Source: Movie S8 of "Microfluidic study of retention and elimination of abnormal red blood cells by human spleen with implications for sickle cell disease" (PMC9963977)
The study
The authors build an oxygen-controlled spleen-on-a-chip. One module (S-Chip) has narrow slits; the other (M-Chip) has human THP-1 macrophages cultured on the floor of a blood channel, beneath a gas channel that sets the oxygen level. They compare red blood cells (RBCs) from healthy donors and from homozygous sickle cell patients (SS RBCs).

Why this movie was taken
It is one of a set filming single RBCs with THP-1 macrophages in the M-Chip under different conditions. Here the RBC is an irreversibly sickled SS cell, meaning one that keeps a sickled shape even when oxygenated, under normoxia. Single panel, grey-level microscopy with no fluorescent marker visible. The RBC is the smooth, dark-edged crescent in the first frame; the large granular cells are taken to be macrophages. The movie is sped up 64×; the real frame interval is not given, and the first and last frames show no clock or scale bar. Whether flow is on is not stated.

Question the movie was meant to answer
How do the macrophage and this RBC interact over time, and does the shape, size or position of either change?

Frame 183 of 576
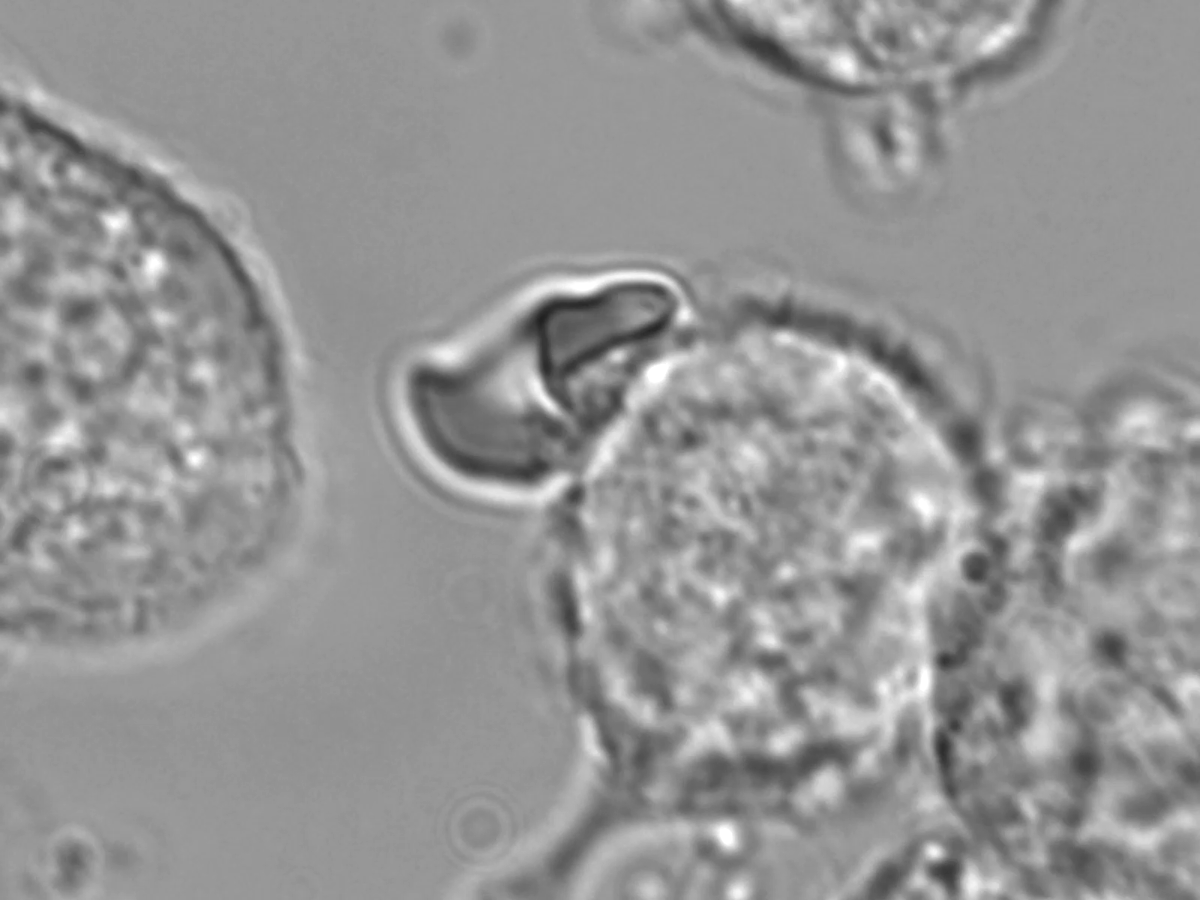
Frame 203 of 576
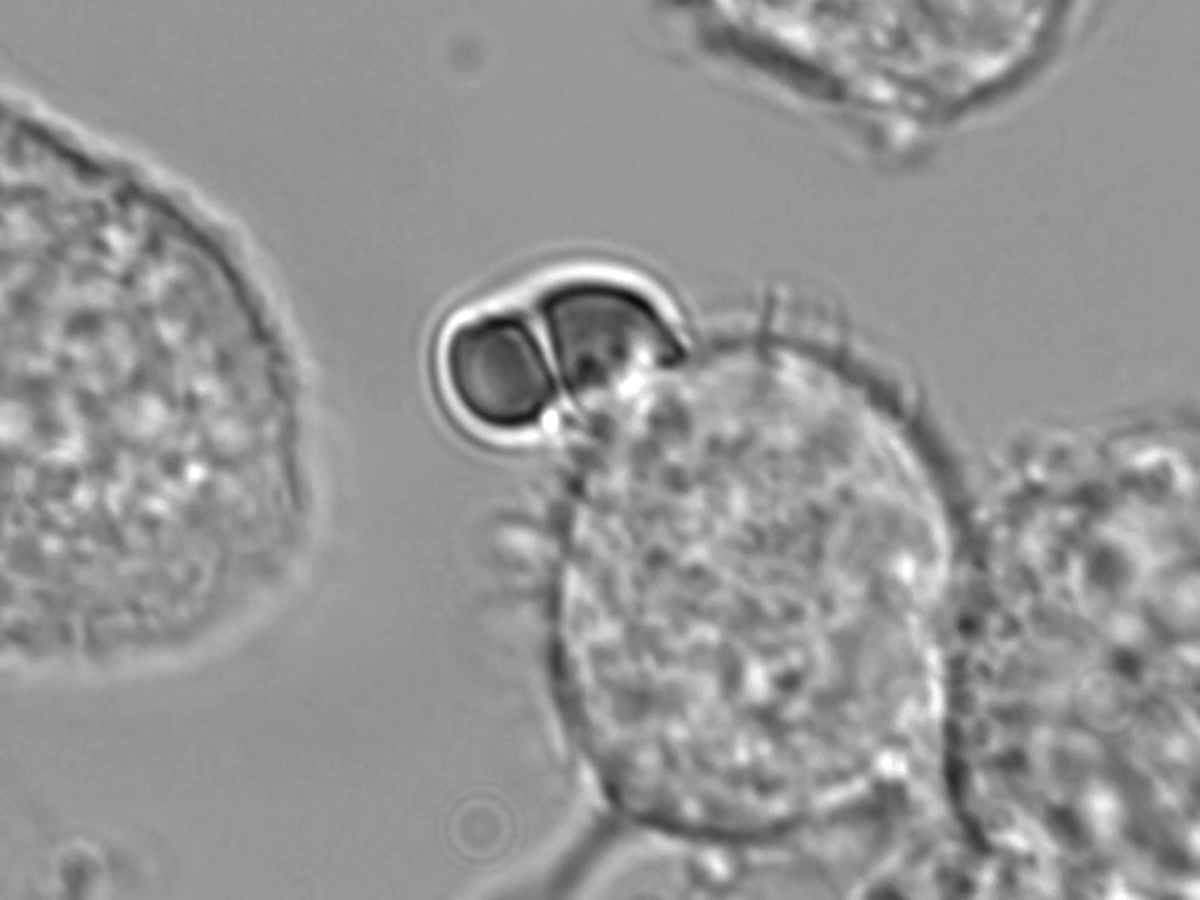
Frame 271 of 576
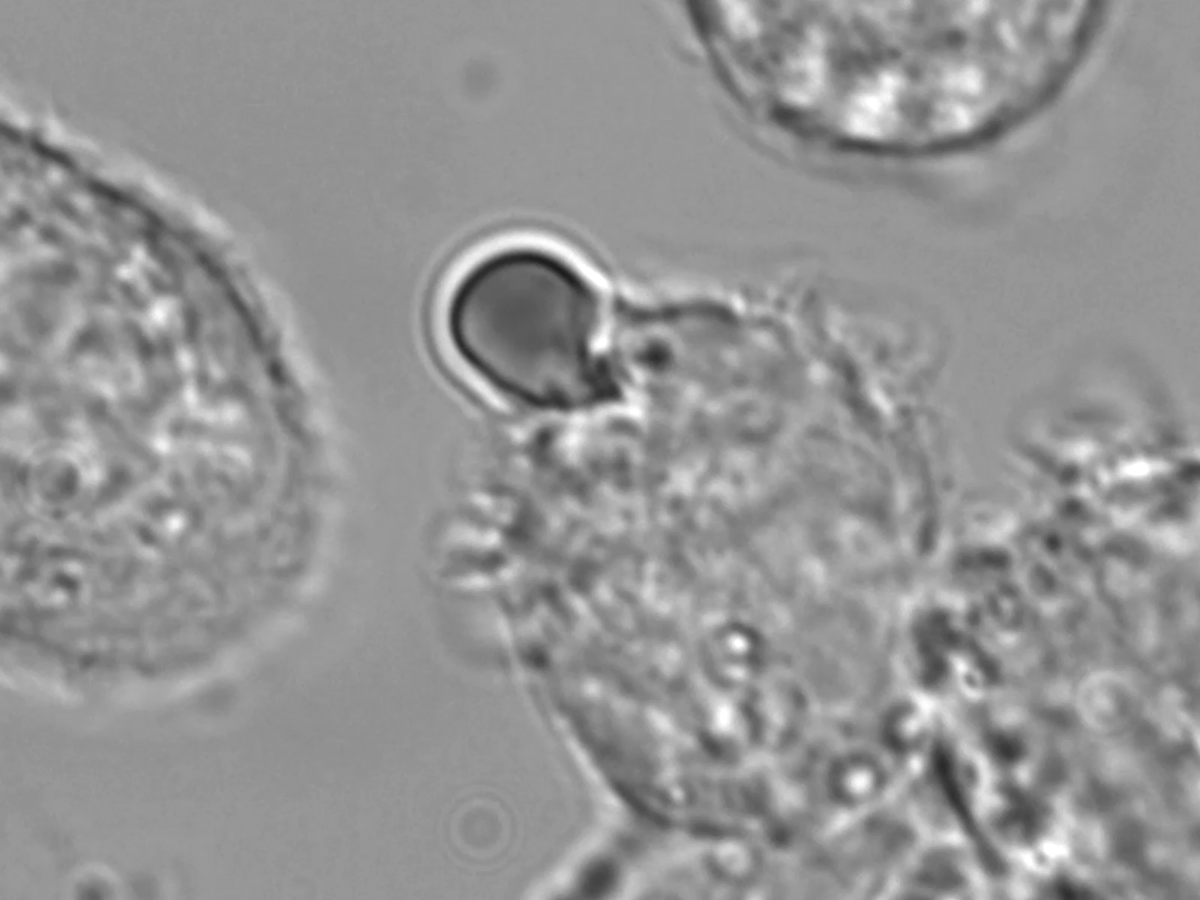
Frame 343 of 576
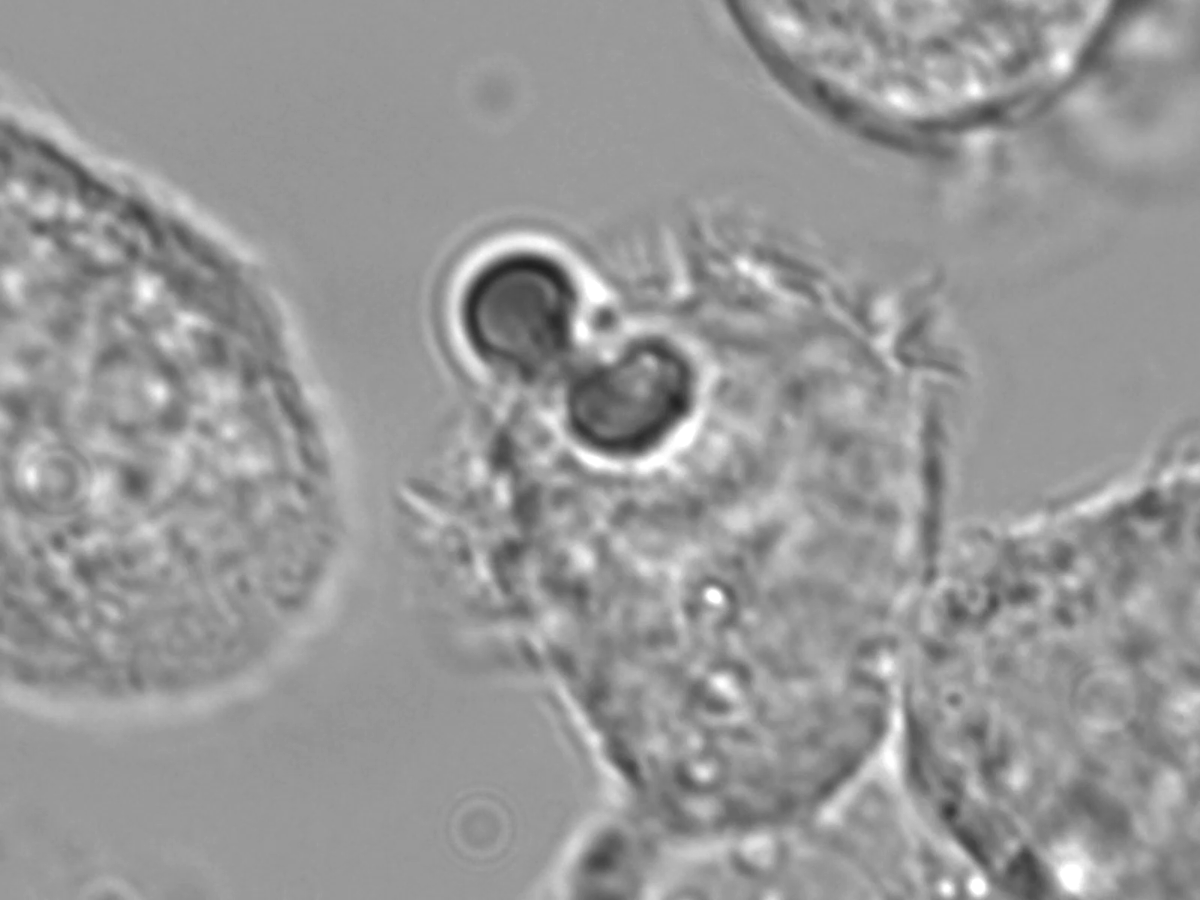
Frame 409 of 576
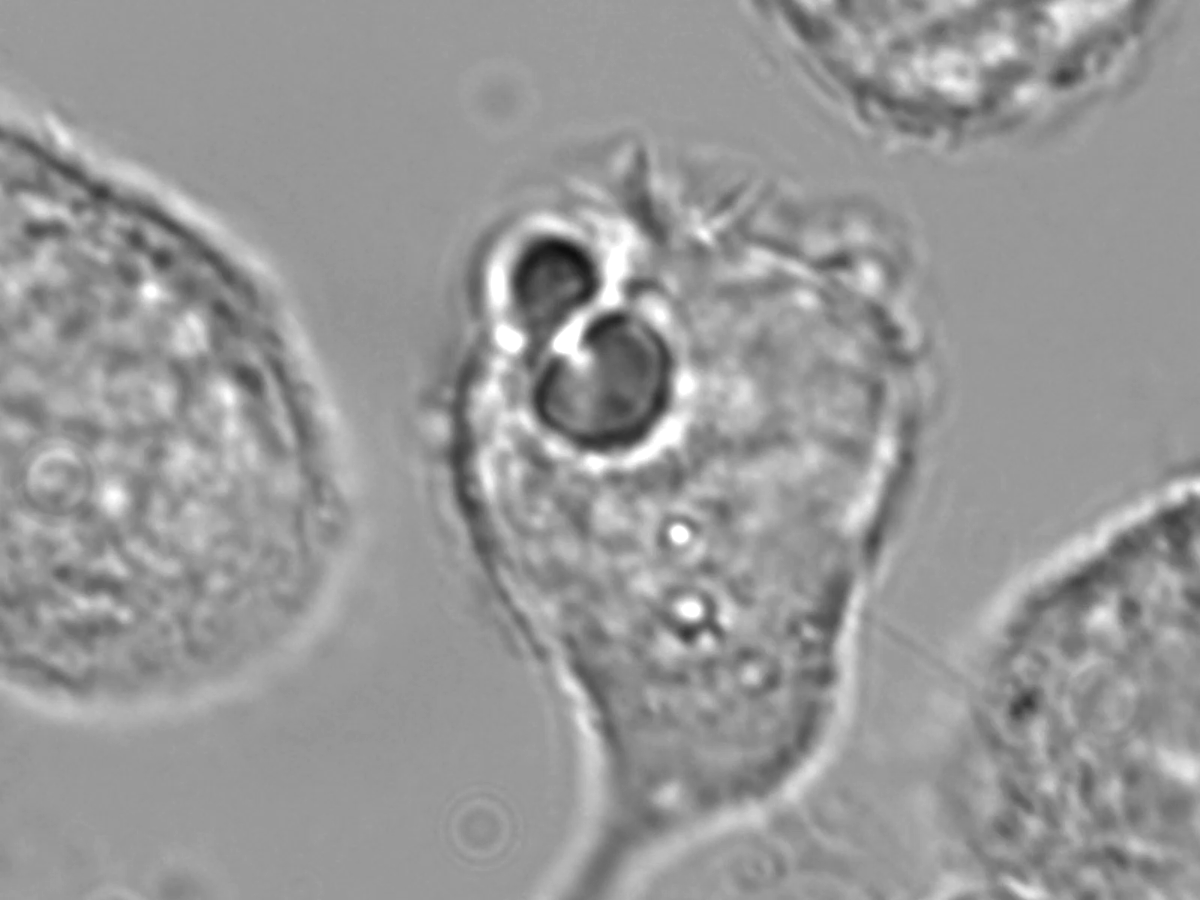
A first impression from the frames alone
Membrane may enter first and haemoglobin follow: a thin curled tongue appears, then inflates as the outer sphere drains. Seen: the red cell's outer part rounds to a smooth sphere (263-279) before the inner part has much bulk. The inner part is first a thin dark strip, then a hook around a bright slit (296), a filled curl with a bright pit (312-329), a kidney shape (343) and an oval (361), while the outer sphere shrinks. Known: a thin crescent has more membrane than a sphere of equal volume needs. Inference: the macrophage first pulled surplus membrane through the neck, leaving a taut outer sphere whose pressure then pushed cytosol inward. Uptake would then have a pulling phase and a passive draining phase. The curl could come from membrane curvature, confinement by the cup or growth around macrophage cytoplasm. The main alternative is a folded cell rotating in depth.

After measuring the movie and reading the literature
Red cell enters as thin tongue, then fills
In two of five filmed uptakes, a red cell rounded into a ball outside the macrophage while joined to a thin tongue at or in the cup, and the tongue then thickened; what drove this was not tested.

The tests that would settle this could not be run: separate labels for red cell membrane and haemoglobin in 3D, and a block of macrophage force. The call budget is also spent, so Movie S11, opened as a rigid-cell control, was not inspected. What follows is about shapes and sizes; cause is untested.

A red cell that stays sickled in oxygen is swallowed here in two connected parts. The crescent is creased (frames 176-214) and the half against the macrophage becomes a ruffled patch. At 265-277 the rest closes into a smooth sphere outside, and the patch shrinks to a thin dark tongue with a dark tip already inside the macrophage outline. These join as a hook, which becomes a kidney shape and then an oval.

Transfer is well supported in this one cell. The outer sphere falls from 1.65-1.69 million cubic pixels (282-305) to 0.74 million (354-361). The inner lobe reaches 0.8-1.1 million at 344 and 1.5-1.7 million at 460. Their sum is constant to about 15%.

That membrane went first is less secure. The hook looks thin, but the area and volume budget only allows a membrane-rich tongue; a compact lobe hidden out of focus would fit at its upper limit. The hook is dark, so it holds some haemoglobin. Early inner volumes could not be measured.

The same order is clear in 1 of 4 other movies inspected: in S10 a disc becomes a ball with a thin strip to the macrophage, which thickens to a lobe. S7 is compatible but unclear. S9 goes against a general rule: the cell rounds and no filling follows. A heated spherocyte in S12 shows no tongue in sampled frames. The count is therefore 2 of 5, one cell each.

Passive drainage is not supported. The outer sphere grew about 15% at 274-290, the direction expected if a thin tongue empties into a larger ball, and the macrophage rim later advances over the outer lobe.

The paper prints this cell in Fig. 4B and calls the rounding pricking and bursting into a smaller spherocyte. Early leakage cannot be excluded, because the crescent's thickness is unknown. The nearest paper opened, PMC8585483, shows phagocytes constricting soft targets and cites multilobed red cells. What remains new is the tongue-then-filling order in single-macrophage uptake, not found in a limited open-access search. I rate it a new case of a known kind.

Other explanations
1. Folded cell rotating or refocusing (~10%). For: a real fold at 176-214; the hook tip starts as an isolated dot, so part lies out of plane. Against: rotating a sphere cannot shrink a sharp circle from R 73 to 56 px while the inner lobe grows.
2. Pricking and bursting with loss of contents, the authors' wording (~15% as main account). For: sudden rounding to a smaller outline; starting volume is unknown. Against: no large deficit between the sphere and the later total. An eyeballed scale (~30 px/um from the Fig. 4B bar) gives ~65-75 fL against quoted MCVs of 69.8 and 101.7 fL (Table S1); weak, since this cell's donor is unknown.
3. A compact, contents-filled lobe out of focus at 266-293 that only comes into view (~20%). For: the area budget permits it at its upper volume bound. Against: only a thin hook is visible, and S10 shows the strip in plane.
4. Squeezing by the cup rim alone, with no membrane-led phase (~15%). It fits the transfer after ~306 but not the earlier thin strip.
Percentages are rough and overlap.

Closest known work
Nearest opened: PMC8585483 (passages read): actin ring constricts deformable targets into dumbbells; cites red cells squeezed into multilobed shapes between two macrophages (Swanson 1999). Same: constriction and lobed targets. Left as new: in a single-macrophage uptake, a thin tongue precedes the bulk and then fills.
PMC9963977 (source, passages read): same event, described as pricking and bursting.
PMC12716991 (passages read): low target tension favours taking surface without volume. Differs: detached small bites, not a connected tongue that fills.
PMC12869388 (opened; search words matched nothing; abstract only): simulated biting versus engulfment of soft vesicles.
PMC10752522 (passages read): sickle RBC adhesion; engulfment not modelled.
PMC4066688 and PMC8191298: seen in search only, not opened; either could hold a closer precedent.

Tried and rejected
First circle fit became unstable once the rim covered the outer lobe; replaced by a seeded fit. Inner contours at 302-332 discarded (308 and 326 jump across the notch). Volumes printed for the flat crescent and disc are meaningless; only projected areas used, and crescent contours cut the outline slightly. No rate law fitted. My earlier statement that the area budget requires a membrane-rich tongue is withdrawn: recalculated, it only permits one. S11 was not inspected. Volumes assume symmetry in depth; differences under ~15% are not trusted.

